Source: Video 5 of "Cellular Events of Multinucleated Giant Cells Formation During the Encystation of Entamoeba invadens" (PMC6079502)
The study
The authors starve cultures of the reptilian parasite Entamoeba invadens (strain IP-1) in encystation medium at 25°C. Besides cysts, rare multinucleated giant cells (MGC) appear, associated with cell aggregates. The authors use live imaging and nuclear and actin staining to study their behaviour and nuclei.

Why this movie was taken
It belongs to the part that compares MGC free in liquid medium with MGC compressed between slide and cover slip; this movie appears to be of the compressed condition. Transmitted-light, label-free time-lapse on an inverted microscope, single panel, no drug treatment indicated. The legend says trophozoites and cysts can also be seen, without marking which cells are which. Printed clock 00:00 to 19:50 min (apparently min:s, so about 10 s per frame). Scale bar 50 µm.

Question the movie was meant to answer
How do the shape, movement and number of giant cells change over time under confinement, if at all?

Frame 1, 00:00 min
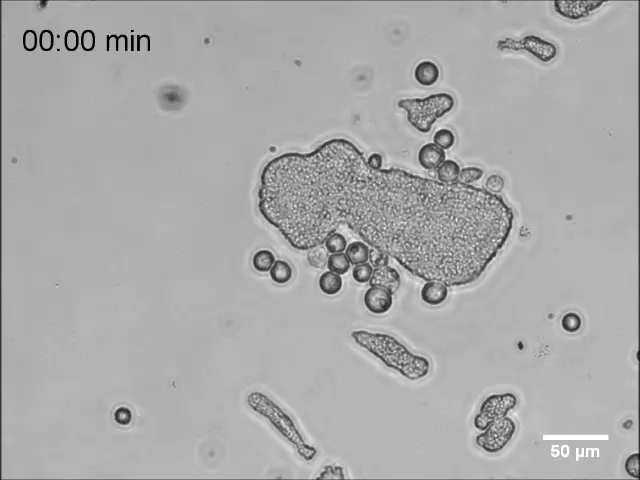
Starved Entamoeba invadens is following several fates here, and the giant cell is the rare one. Normally, starving trophozoites aggregate, round up and build a chitin wall, becoming cysts that in other work reach four nuclei. A few cells associated with aggregates instead become multinucleated giants, which could arise by fusion or by nuclear division without cytokinesis; a single frame cannot tell these apart. All of these amoebae move by actomyosin: cortical contraction pressurises the cytoplasm, which pushes out where the cortex is weak or detached.

The giant cell is one continuous granular body about 190 µm long, several times the length of most trophozoites, with a waist between two broad lobes. Its evenly granular, spread-out cytoplasm fits flattening under the cover slip; its nuclei cannot be picked out without a stain. Smooth, round, refractile cells of roughly 15–20 µm, probably cysts or precysts, cluster at the waist and along its flanks, perhaps remnants of an aggregate. Elongated trophozoites nearby, one with a ragged, uroid-like tail, look polarised for crawling, and two others touch.

The experiment asks whether confinement lets this giant crawl, change shape or divide. The waist could be a passing contraction, an early split or two cells joining; only time will show which.

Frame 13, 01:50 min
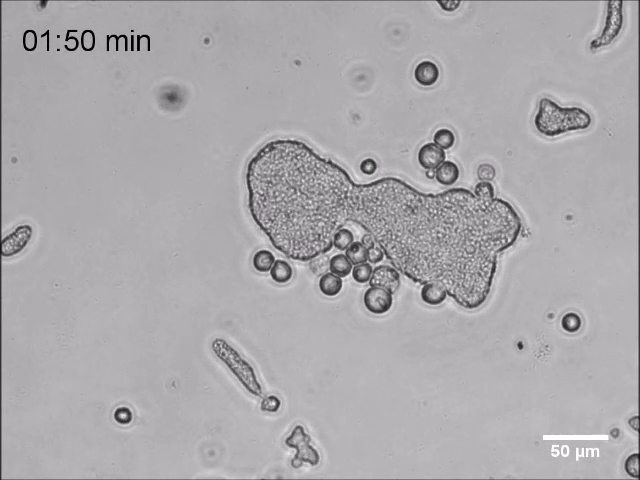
The giant cell is pulling in two directions. Its rounded lobe pushes its outer edge about 10 µm away from the waist, while the opposite end, smoothly convex at first, splits after about 01:00 into two blunt pseudopods, the longer advancing by roughly 15–20 µm. Meanwhile the waist narrows from about 50 to 27 µm. Actomyosin contraction probably drives cytoplasm into these fronts, and separate fronts in so large a cortex may be poorly coordinated, so the body stretches more than it travels. Opposing traction could thin the waist, but a contractile belt there would look the same. Deepening favours a developing constriction over two cells merging, though the bridge remains wide and granular.

Its round neighbours mostly stay put, so they are not crawling. The touching trophozoites separate by 00:30 and crawl off, showing contact without fusion. Another moves about 25 µm/min, trailing a narrow-necked knob, probably its uroid or an attached cell. Confinement therefore does not stop motility.

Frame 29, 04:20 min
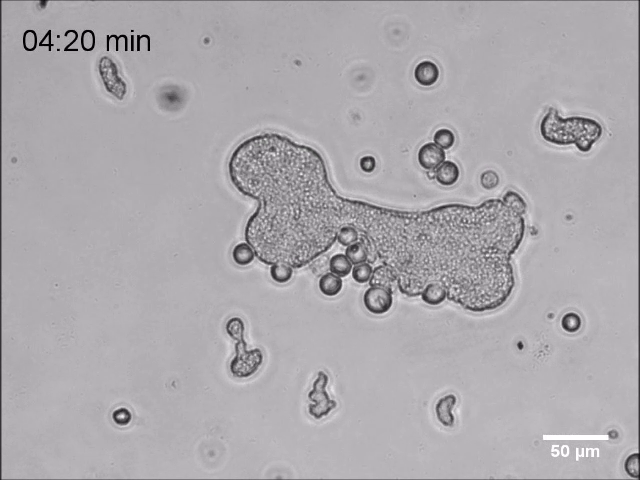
The giant cell keeps drawing out its bridge while it reorganises its fronts. Its rounded lobe extends one pseudopod about 14 µm outward while another bulges beneath it, with an indentation between them clear from 03:00. At the opposite end the earlier cleft fills by about 02:20, and the lower front then broadens into a shallow notch. Cytoplasm is probably being redirected wherever the cortex locally yields, so fronts merge and split while the two ends still move apart and the body lengthens to about 230 µm. The waist narrows only slowly, from about 27 to 22 µm, as its free margin retreats roughly 10 µm toward the cysts. Slow thinning during stretching fits traction and leaves a developing constriction possible; the bridge is still granular.

The lower bulge shoves one round cell about 15 µm from its partner, which stays put: passive displacement of a non-crawling cell. A small cell rides along the giant's margin without visibly fusing.

The knobbed trophozoite stalls, and within about 30 s most of its cytoplasm passes to the former rear, leaving a small front knob. This favours a continuous uroid and reversed polarity, though unequal division remains possible.

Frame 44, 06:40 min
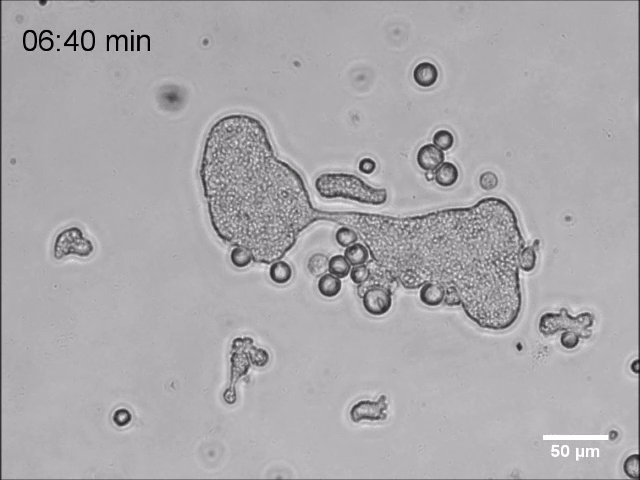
The giant cell now looks as if it is dividing by traction. Its rounded lobe fills the indentation between its two pseudopods and moves about 20 µm outward, while the opposite lobe barely retreats from the bridge and instead fills its notch and extends sideways by some 15 µm. The bridge thins steadily, from about 22 µm to 11 µm at 05:30 and 5 µm by about 06:10, then draws into a short thread. Crawling forces probably pull the bridge thin as cytoplasm drains into both lobes, although a contractile belt could contribute. It is still unbroken, and nuclear distribution is unknown.

An arriving trophozoite crawls at roughly 100 µm/min past the round trio and reaches the bridge's side. In other work, E. invadens "midwife" cells help sever such bridges; this one stays a few micrometres short of it.

The small cell crawls along the giant's margin without fusing. The knobbed trophozoite no longer travels: it pushes out a stalked knob opposite its old one and then a round side lobe, with small blebs between. All parts stay joined, which favours one continuous cell with an unstable cortex.

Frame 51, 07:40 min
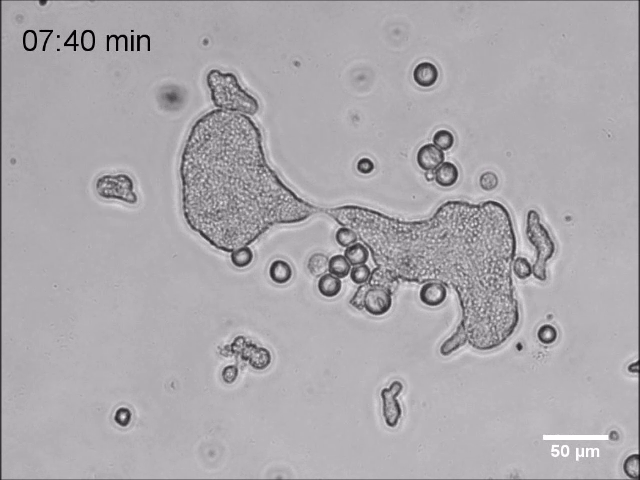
The giant cell is still dividing, with its cytoplasm now almost parted at the bridge. Granular cones taper toward the thread from both sides, leaving only a short, pale stretch roughly 3–4 µm wide, probably little more than cortex and membrane with few granules. It still looks continuous. The rounded lobe turns its front and advances about 15 µm sideways, peeling away from one round neighbour, while the opposite lobe extends a broad pseudopod by a similar distance roughly at right angles to the bridge. Sustained pulling therefore still fits, though a local contractile ring remains possible.

The candidate midwife leaves the bridge and crawls along the rounded lobe to its far end, so it shows no help with severing. Another trophozoite drags a round cell about 15 µm, drops it, then slides along the opposite lobe: brief adhesion without fusion. A small slender cell slides along that lobe's lower edge to its tip, while the earlier margin crawler stays on the outer flank. The knobbed trophozoite draws its new knob in by about 15 µm while its side lobe swells and its middle shrinks, so cytoplasm is probably passing between joined lobes.

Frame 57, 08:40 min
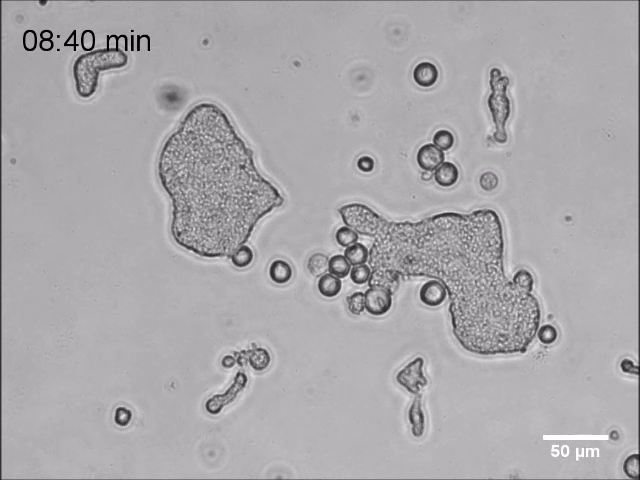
The giant cell has completed division: its bridge parts between 08:20 and 08:30, leaving two giant cells. The cones then separate quickly, opening a gap of roughly 40–45 µm by 08:40. The rounded daughter's pointed stump withdraws about 10 µm per 10 s, while the other's becomes a blunt, granule-filled knob. Released tension and cortical contraction probably pull the stumps in. Neither visibly leaks cytoplasm, suggesting the membrane sealed promptly.

No trophozoite is at the bridge when it breaks, and the candidate midwife is already crawling away, so severing here needs no visible midwife. Traction fits: the rounded daughter spreads about 17 µm away from the bridge, and the other's pseudopod swells broadly as its neighbouring corner retracts. A contractile ring remains possible, and how the nuclei were shared is unknown.

The knobbed trophozoite sends out a thin process after 07:50, which fills into an elongated body about 30 µm long, joined only by a thin strand to its remaining knobs: cytoplasm moving into a new front, or an unequal division begun. The slender cell leaves the giant and meets a ragged trophozoite without visible fusion.

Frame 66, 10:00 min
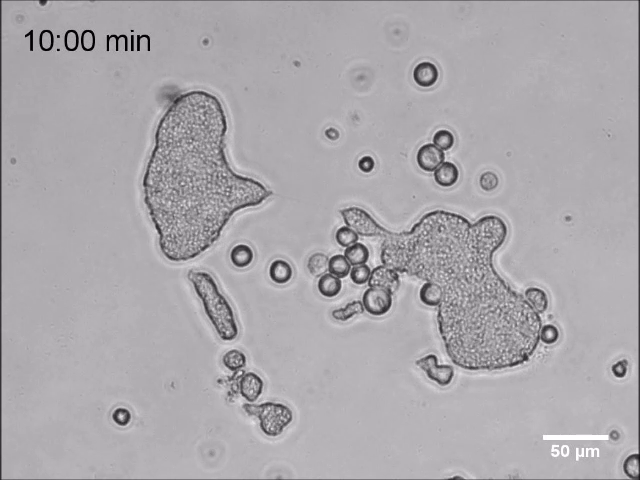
The two giant daughters now behave as independent crawlers, and their severed ends become trailing parts. The rounded daughter moves its broad outer flank about 12 µm away from the break and lengthens sideways to about 130 µm. Its stump recoils no further at first, then follows as a tapered tail ending in a fine thread, probably a retraction fibre or bridge remnant. Fast recoil has thus given way to crawling.

The other daughter pushes the lobe farthest from the break about 12 µm forward while its rear peels off the round cells. Its old stump stays behind as a knob on a thinning neck, probably still attached there as cytoplasm drains forward. It could retract or pinch off.

A trophozoite crawls along the rounded daughter at roughly 150 µm/min without fusing. The knobbed trophozoite takes its elongated body back and swells into rounded lobes instead, which favours one cell rather than a division. Another trophozoite crawls against it from about 09:30 and is pulling free by 10:00, again without lasting fusion. The slender and ragged trophozoites separate.

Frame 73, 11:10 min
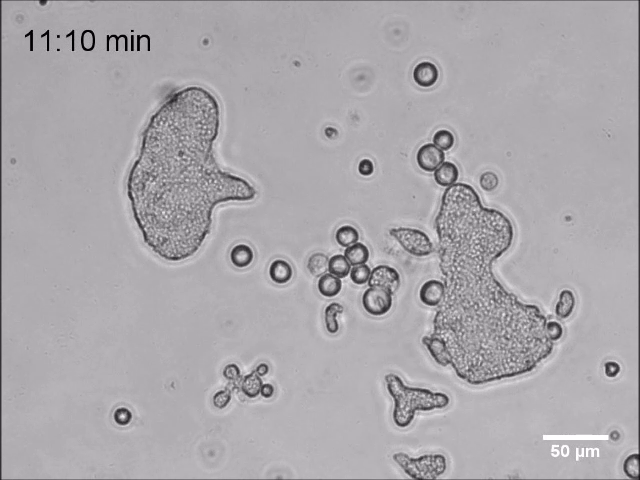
The second giant daughter appears to divide again, very unequally, as its old stump becomes a spindle about 33 µm long. The knob stays anchored until about 10:30 while the neck thins to a thread, is then dragged after the giant, and looks separate at 11:10. Traction on an adhering tail probably drives this. A hair-thin link could remain, and whether the fragment carries a nucleus is unknown.

The giant draws its rear corner roughly 45 µm from the cysts as its nearer lobe pushes about 20 µm to the round trio, so cytoplasm is probably redirected there. The rounded daughter crawls about 12 µm, its blunting stump keeping pace and its thread gone from view.

The knobbed trophozoite, which stays in place, inflates several small round lobes between 10:30 and 11:10, some on stalks. They are probably blebs where membrane lifts off weakened cortex, filled by cytoplasm squeezed from its other lobes; injury or fragmentation is possible. One trophozoite crawls at about 145 µm/min, then stalls into three competing pseudopods.

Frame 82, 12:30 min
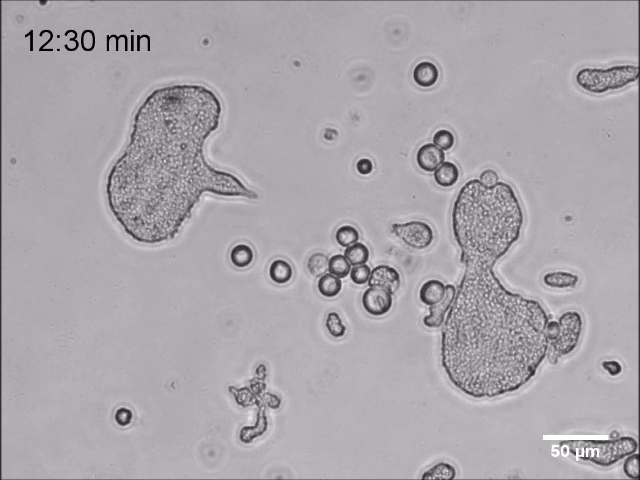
The second giant daughter is building a new waist, possibly the start of a further division. Its paired bulges merge into one lobe about 50 µm wide while the larger lobe rounds up and advances about 10 µm the other way. The neck between them steadily narrows from roughly 37 to 22 µm. Opposed pulling probably draws cytoplasm into both lobes again, but the bridge is still broad and granular, so it could yet relax.

The stump-derived fragment is now clearly severed. It is still drawn after the giant until about 11:50, suggesting a fine link lasted that long, then rounds into a teardrop about 20 µm away with no visible link. The rounded daughter's outer flank moves about 16 µm away, but its stump tip stays put and thins to a thread: probably an adhering tail under tension.

The knobbed trophozoite's round lobes become elongated and branched, still joined by strands. Lobes that elongate, bend and exchange volume behave as pseudopods more than as passive blebs. The three-armed trophozoite and another touch, then separate without lasting fusion; one slides along the giant's margin.

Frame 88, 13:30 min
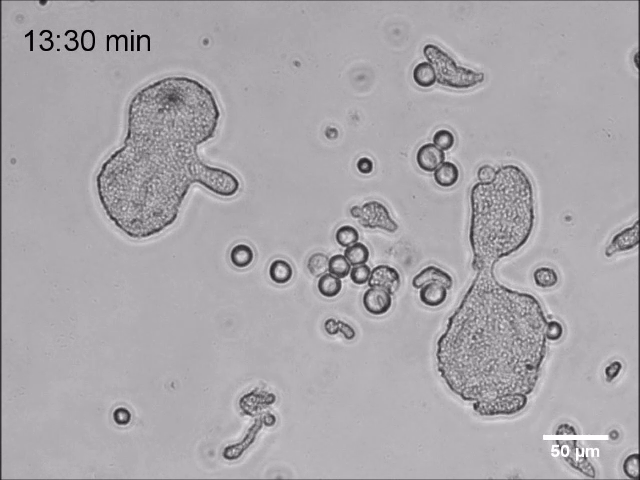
The second giant daughter is moving further toward another division, as its bridge thins from about 22 to 12 µm. The lobe nearer the round trio does most of the pulling: it lengthens and shifts about 10 µm away while the larger lobe moves its far edge only some 5 µm. Traction fits, though local contraction could help. The bridge remains continuous. An arriving trophozoite touches the larger lobe's far end at 13:10 and flattens there, with both margins still distinct: adhesion, far from the bridge, without visible fusion.

The rounded daughter's tail releases by 13:30, its fine thread vanishing as the tip withdraws about 14 µm into a blunt finger. This supports an adhering tail under tension. Its body also indents into a shallow waist, which may relax.

The stump-derived fragment extends a process and crawls about 30 µm toward the cysts, so it retained working motile machinery, though that does not prove it has a nucleus. The knobbed trophozoite pours cytoplasm into one elongated lobe beside a folded one, with the two still joined. It is reshaping as one connected body.

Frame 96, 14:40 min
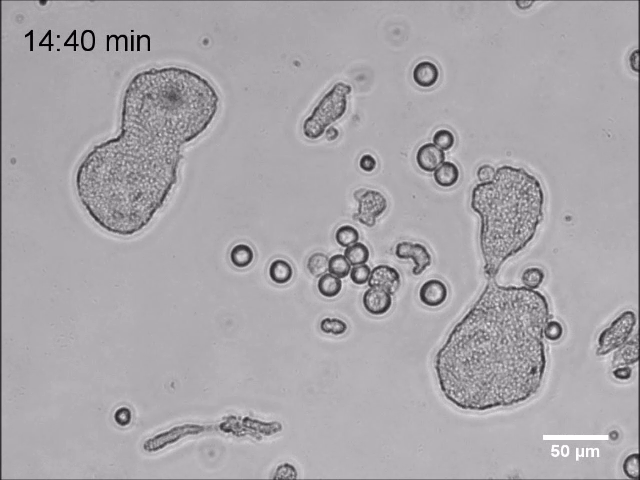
The second giant daughter is close to a second division: its bridge thins from about 12 to 5 µm but still looks continuous. The lobe nearer the round trio narrows into a cone as its outer flank swells about 8 µm sideways, while the larger lobe hardly moves. This again fits traction draining cytoplasm from the neck, with local contraction possible. A tiny knob at the junction may be folded cortex or a bleb. A small granular cell touches the larger lobe's shoulder, some 20 µm from the bridge, so no midwife is evident.

The rounded daughter absorbs its roughly 33 µm tail by 14:40, mostly between 13:40 and 14:10, while its lower lobe advances about 16 µm. Its waist persists near 45 µm, so lobes may again be pulling apart.

The trophozoite adhering to the giant detaches without fusing and crawls off alongside another. The knobbed trophozoite's elongated lobe pushes its tip out by about 60 µm but stays tethered by a thin strand to the ragged remainder. Crawling away against a thinning link could divide this ordinary-sized cell unequally too.

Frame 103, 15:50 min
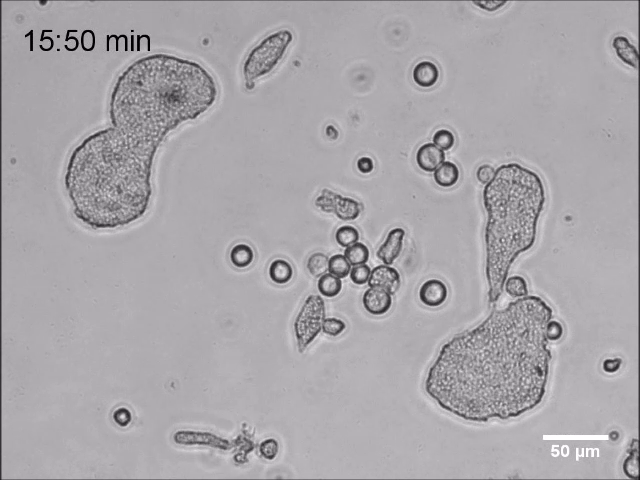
The second giant daughter's bridge is down to a pale strand, but its division is not finished. Granules leave the neck by 15:10, and a strand about 3–4 µm wide still joins the two lobes at 15:50, some 7 µm long. Between 15:20 and 15:30 the smaller lobe's granular tip runs about 12 µm along it toward the larger lobe, whose cone flattens as its far edge shifts about 7 µm away. Both lobes therefore take part in stretching what is probably only cortex and membrane; local contraction remains possible. The small granular cell comes up to the tail's side by 15:50, so a midwife role is possible but unproven.

The rounded daughter's waist narrows from about 45 to 35 µm as its upper lobe advances about 10 µm, consistent with opposed lobes pulling on a still-broad bridge. A trophozoite approaches it, turns and leaves without fusing.

The knobbed trophozoite draws its elongated lobe back about 23 µm toward the ragged part, whose far end compacts into a small round body. This favours a contractile connection, but fragmentation remains possible. Another trophozoite briefly touches that far end, then crawls to the cysts.

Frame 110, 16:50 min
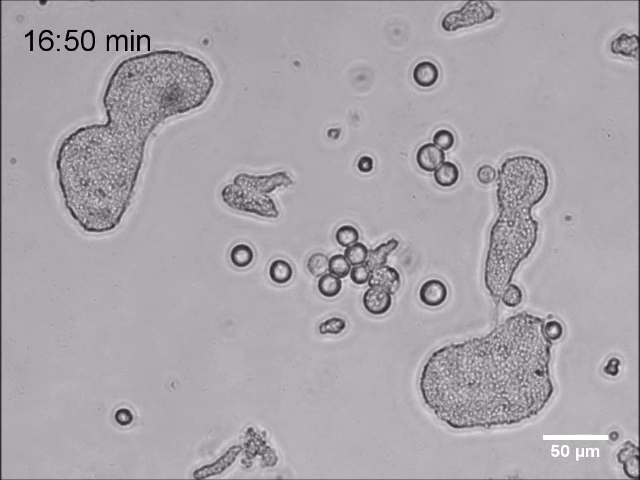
The second giant daughter's last link is being stretched: a hair-thin thread still runs from the smaller lobe's tail to the larger lobe. The larger lobe withdraws its facing shoulder about 12 µm and bulges the opposite way, so the thread lengthens to roughly 17–20 µm; it is probably a membrane strand under tension, with almost no cytoplasm passing. The small granular cell now sits at the tail beside it, so midwife help is possible but unproven.

The smaller lobe meanwhile pinches in the middle from about 39 to 21 µm as its far end advances some 5 µm and peels off a round cell. Its new head and the tethered tail may be pulling apart, but this waist could relax. The rounded daughter's bridge stays broad, near 30–35 µm, while its lower lobe shifts about 7 µm and tapers.

A trophozoite squeezes between the cysts at roughly 100 µm/min, then at 16:40 meets the stump-derived fragment, which has stretched out and crawled some 45 µm in 40 s. Their outlines remain distinct, showing adhesion without visible fusion. The knobbed trophozoite bends its elongated lobe, which stays joined to the ragged part.

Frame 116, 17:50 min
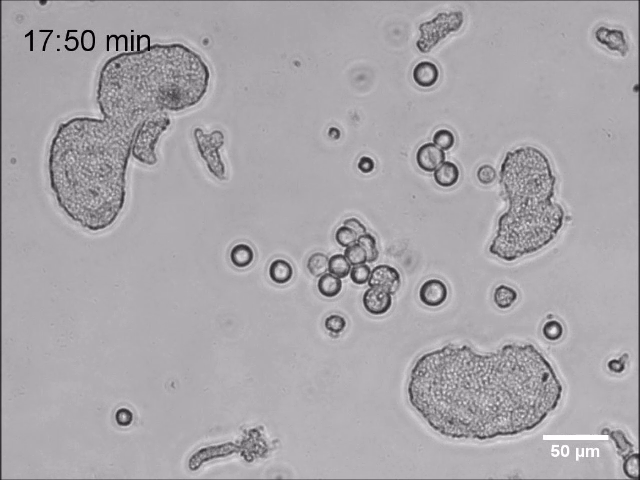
The second giant daughter now finishes its second division: the thread is present at 17:00 and gone by 17:10. Both ends respond as if tension had been released. The smaller product pulls in about 35 µm of tail, then spreads that end sideways, while the larger withdraws its facing shoulder by roughly 24 µm into a broad oval with a shallow notch. The small granular cell was beside the tail at the break and is then left behind. It could have helped, but no action on the thread is visible.

The smaller product's waist holds near 19–20 µm until about 17:30, then widens to roughly 30 µm, so my possible third split is relaxing as cytoplasm redistributes once the tail is free.

The trophozoite and the stump-derived fragment separate without fusing. The trophozoite crawls at about 100 µm/min to the rounded daughter and, from 17:30, bends into the concave side of its bridge; the fragment follows at a distance. The trophozoite is a candidate midwife, but the bridge remains near 30 µm, broad and granular. Another trophozoite wraps around the cysts, and the knobbed trophozoite's elongated lobe stays tethered to its compacting part.

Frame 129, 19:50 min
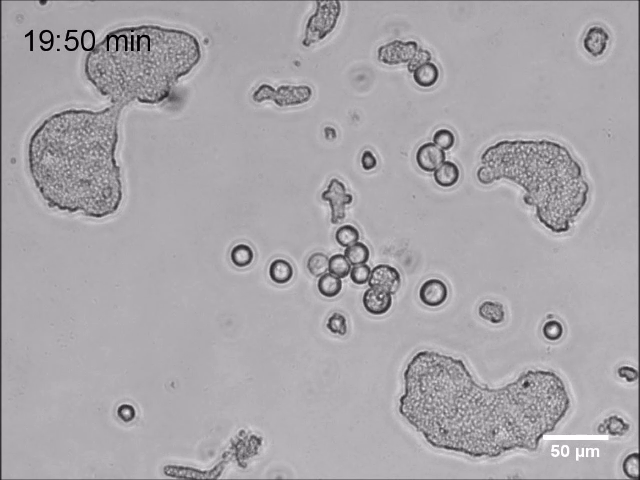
The rounded daughter is now heading for its own division: its bridge thins from about 28 to 10 µm, fastest before 19:00, but remains continuous and granular. The lower lobe advances about 16 µm sideways while the upper lobe pushes some 13 µm away, so opposed traction is probably draining the neck, with local contraction still possible. The candidate midwife leaves by 18:10, when the bridge is still about 24 µm wide, then lies against the stump-derived fragment and separates without fusing by 19:10. Most thinning therefore needs no visible helper. The fragment is still changing shape at 19:50.

The smaller product abandons its split, merging its lobes into a crescent whose tip reaches a round cell. The larger product's notch deepens as both shoulders extend, and its middle narrows from about 63 to 50 µm, still broad. The smaller product shows that a waist is not a commitment to divide.

The cyst-wrapping trophozoite crawls off, leaving the cysts in place. By the end, one compressed giant has become three, with a fourth possible; how nuclei were shared remains unknown.

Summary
Starved *Entamoeba invadens* mostly head toward cysts, but a few become multinucleated giants that still crawl as amoebae. Actomyosin probably drives granular cytoplasm into whichever part of the cortex yields, so one large body can form competing fronts. Here a flattened giant about 190 µm long (00:00) stretched to about 230 µm by 04:20. As its lobes moved apart, the waist thinned from about 50 µm to a 3–4 µm strand (07:40) and parted at 08:20–08:30. Both stumps withdrew without visible leakage, suggesting prompt sealing. One daughter then shed a small fragment (thinly linked at most by 11:10, separate by 12:30) and divided again, a pale strand and then a hair-thin thread persisting from about 15:10 until 17:00–17:10. The other daughter was still joined by a bridge about 10 µm wide at 19:50. Traction fits these events, though local contraction may contribute. Trophozoites crawled, touched and separated without visible fusion, and one passed cytoplasm among several joined lobes without clearly dividing, while the round, probably encysting cells moved only when pushed or dragged.

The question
Under confinement, giant cells change shape continually, crawl, and increase in number by successive cytofission: one at 00:00, two from 08:30, three from 17:10, plus a small motile fragment. A fourth giant remains only possible at 19:50. Net movement is modest, usually tens of micrometres over several minutes, whereas trophozoites can exceed 100 µm/min. The clearest frames are 00:00, 07:40 and 08:20–08:40 for the first division, 15:10, 16:50 and 17:00–17:10 for the second, and 19:50 for the outcome. The movie answers the descriptive question clearly, but for one lineage. It only partly addresses confinement's effect, because it shows no uncompressed giant. In frames sampled from the neighbouring movie of a giant in medium (S3), that giant stays one rounded body, but it is another cell under different imaging. Nor can this movie show how nuclei were shared.

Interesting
First, waists are reversible until late. One narrowed to about 19 µm, then relaxed after 17:30, whereas both necks that reached about 5 µm eventually broke. The relaxation is clear; drained cytoplasm as a point of no return is speculative, and in *E. histolytica* 8 of 40 divisions stretched a long, thin bridge that then contracted and rejoined the halves (PMC2659751). Many measured necks, plus myosin inhibition or reduced adhesion, would test it.

Second, scission seems not to require a midwife. No trophozoite was at the bridge at 08:20–08:30, and one visited the third bridge but left by 18:10. I am confident for the first break; the second had a small cell beside its thread. *E. histolytica* likewise severs bridges with or without helpers (PMC2659751). Isolated giants with labelled actin and myosin could separate traction from a contractile ring.

Third, the stump-derived fragment crawled about 30 µm by 13:30, later covered some 45 µm in 40 s, and was still active at 19:50, having touched a trophozoite twice without fusing. It may be a nucleated small cell or an enucleate cytoplast. Its lasting motility is fairly certain, its nuclear content unknown. Live nuclear labelling and tracking of survival and encystation would decide.

